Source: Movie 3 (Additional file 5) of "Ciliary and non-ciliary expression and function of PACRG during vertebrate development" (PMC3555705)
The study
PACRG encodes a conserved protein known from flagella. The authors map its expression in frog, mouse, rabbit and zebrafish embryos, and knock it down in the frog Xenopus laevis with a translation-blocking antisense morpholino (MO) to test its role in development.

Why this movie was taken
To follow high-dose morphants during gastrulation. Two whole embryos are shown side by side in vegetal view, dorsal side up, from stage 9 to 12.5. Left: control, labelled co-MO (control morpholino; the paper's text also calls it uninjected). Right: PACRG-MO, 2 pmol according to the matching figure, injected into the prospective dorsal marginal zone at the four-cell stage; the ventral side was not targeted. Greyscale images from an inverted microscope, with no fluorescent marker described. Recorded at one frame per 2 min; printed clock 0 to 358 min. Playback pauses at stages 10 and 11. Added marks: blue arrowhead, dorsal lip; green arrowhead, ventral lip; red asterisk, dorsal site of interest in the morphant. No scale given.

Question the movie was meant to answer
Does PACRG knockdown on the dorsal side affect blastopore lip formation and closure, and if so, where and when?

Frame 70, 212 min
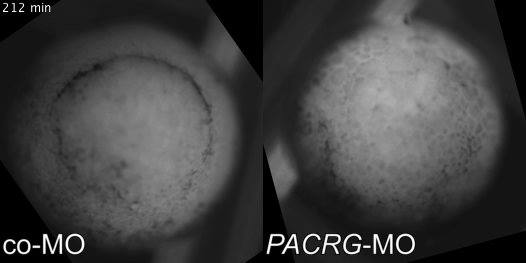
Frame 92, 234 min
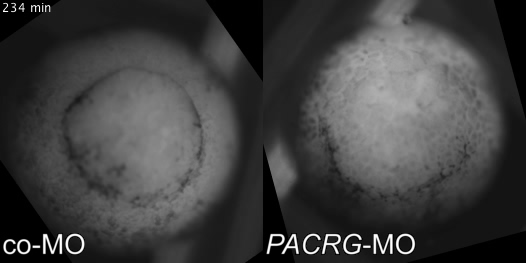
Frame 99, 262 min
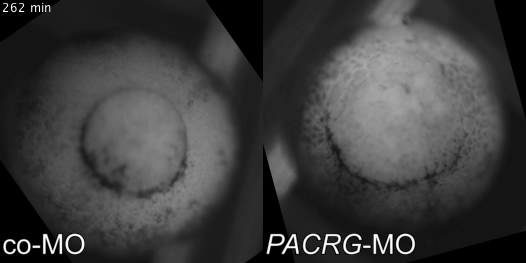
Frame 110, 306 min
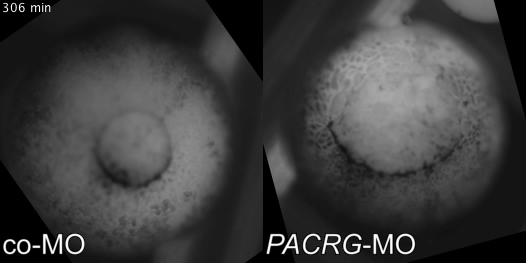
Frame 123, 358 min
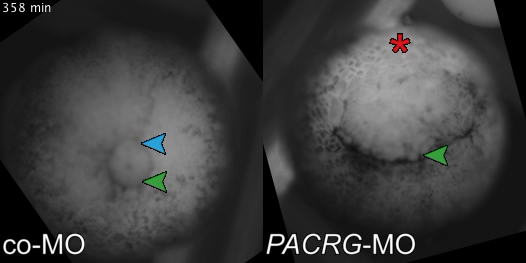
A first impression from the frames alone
The open ends of the morphant lip become pigmented nodes with cells stretched radially toward them. Seen: the ventral arc stops at a dense pigmented point on each flank, and neighbouring pale-bordered cells elongate toward that point like spokes; one end is clear from about 274-278 min and the other from about 322 min. The arc's middle meanwhile moves dorsally and flattens. A normal lip is a closed ring and has no such ends. Inference: the nodes may be force-bearing boundaries where contracting marginal tissue anchors on tissue that does not constrict, letting an open arc shorten without a ring. Alternatives are local ingression, a wound-like pucker, or simply the last cells to constrict.

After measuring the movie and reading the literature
Frog embryo's half-formed lip has dark ends
In one frog embryo whose gastrulation lip forms only on its ventral side, both ends of the open lip tighten into dark points, but nothing shows that they anchor force, and on one side the lip appears to go on forming late toward the back.

Force, myosin and morpholino distribution could not be tested: the movie has no markers and one morphant. What follows is about two ends of one lip.

During frog gastrulation, surface cells shrink their outer faces and concentrate pigment, drawing the dark blastopore lip. Normally it starts dorsally and spreads into a ring. Here the injected dorsal side makes no lip on time, so the ventral lip is an open arc.

Seen: 2 of 2 ends become dense dark points. The left sharpens at about 250-282 min; the right darkens from about 298 min and matches it by the end. The arc between them shortens from 200 to 149 px while the chord falls only from 151 to 133 px. Repeated frames do not explain this.

The spokes are weak. A fan can be seen by eye, but with the arc left out, texture points to the left end no better than to random positions in all 9 frames tested; on the right 3 of 8 late frames pass the 95th percentile. The best-placed pale cell already pointed to the left end by 258 min and shows no clear later stretching.

The ends differ. The right one forms by packing of small cells beyond the old tip. From 338 min the flank dorsal to it darkens, to 17.5% of that sector against a baseline below 1%; the left rises only from about 2 to 6%. Figure 7C'', about 50-60 min after the movie ends by my estimate, shows the right lip continued nearly to the dorsal asterisk, and a dark end still present on the left. So the right node looks like a stage of delayed lip formation. Against this, both nodes drift ventrally, the sector still nearer dorsal does not darken, and the new dark areas are patchy. The control also has a dense spot beside its unfinished lip, later passed by it, though without a fan.

Force-bearing anchors are not supported, only not excluded. Arc shortening fits convergent thickening (PMC9064293), stretched neighbours fit passive stretching beside constricting cells (PMC10733383), and an arc anchored at both ends is already proposed for normal dorsal tissue (PMC5896886).

The paper reports the missing dorsal and timely ventral lip, not the ends or the late right-flank lip. What remains new is a description in one embryo, and a hint that 'did not form' may partly mean 'formed late on one side'.

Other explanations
1. Force-bearing anchors (reader). FOR: chord 148-151 px from 258 to 298 min while the arc shortened (early right-end tracking weak). AGAINST: both ends then moved inward, chord 133 px; right end is itself a converging cell group and is not a discrete end in Fig 7C''. No force measured. About 15% in strong form; passive neighbours pulled by a constricting edge is ordinary and likely.
2. Edge of morpholino-containing tissue. FOR: broad pale-bordered cells dorsal to the left end, which stays focal. AGAINST: no tracer shown; the left end is not fixed but moves 13 degrees ventrally. About 45% left, less on the right.
3. Wound-like pucker or local ingression. FOR: focal dark point with a local fan. AGAINST: continuous with the lip, no leakage or extruded cells seen. About 10%; subsurface events are invisible.
4. Viewing angle. FOR: ends lie on the curved flank, late right patches are blurred. AGAINST: contrast is normalised to local brightness, rises 3-7 fold, and the right end darkens while moving inward. Under 5% for the ends; perhaps 20% for the late dorsal patches taken alone, less with Fig 7C''.

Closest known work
Nearest: PMC10733383 (opened by passages): isotropically constricting Xenopus cells make neighbours expand or elongate; same principle as the spokes, different tissue and stage.
PMC5896886 (opened by passages): marginal-zone tension closes the blastopore; a normal dorsal arc of deep cells is anchored at both ends to vegetal endoderm near bottle cells. Same anchored-arc idea, but deep, dorsal, normal.
PMC9064293 (opened by passages): convergent thickening in all marginal-zone sectors, with or without bottle cells; can shorten an open ventral arc without anchors.
PMC3555705 (source, opened): same embryo; lacks any account of the ends.
PMC12381922 (abstract in search only): Diversin at junctions beside constricting cells.
Left as new: only the description, in one embryo, of unequal ends on an open ventral lip and of late right-flank lip formation. Six searches found no such description; they cover titles and abstracts of open papers only.

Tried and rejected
Full-annulus radial alignment as proof of spokes: ridges and control positions score as high or higher. Sector-excluded test: 0 of 9 left frames, 3 of 8 right frames above the 95th percentile. Pale-cell outline: unstable. Flow divergence as proof of nodes: the whole lip converges; the left end is only in the most convergent 8-29%, the right 7-21%. Node movement as proof of a dorsally moving front: came out opposite, both move ventrally. My earlier statement that the left flank shows nothing comparable was too strong: it darkens about 2 to 6%. Control spot as exact match: no fan seen. Ring-radius fit for timing: first frame fitted (92) is off the trend, so the offset rests on frames 95-99 and Fig 7B' read by eye.

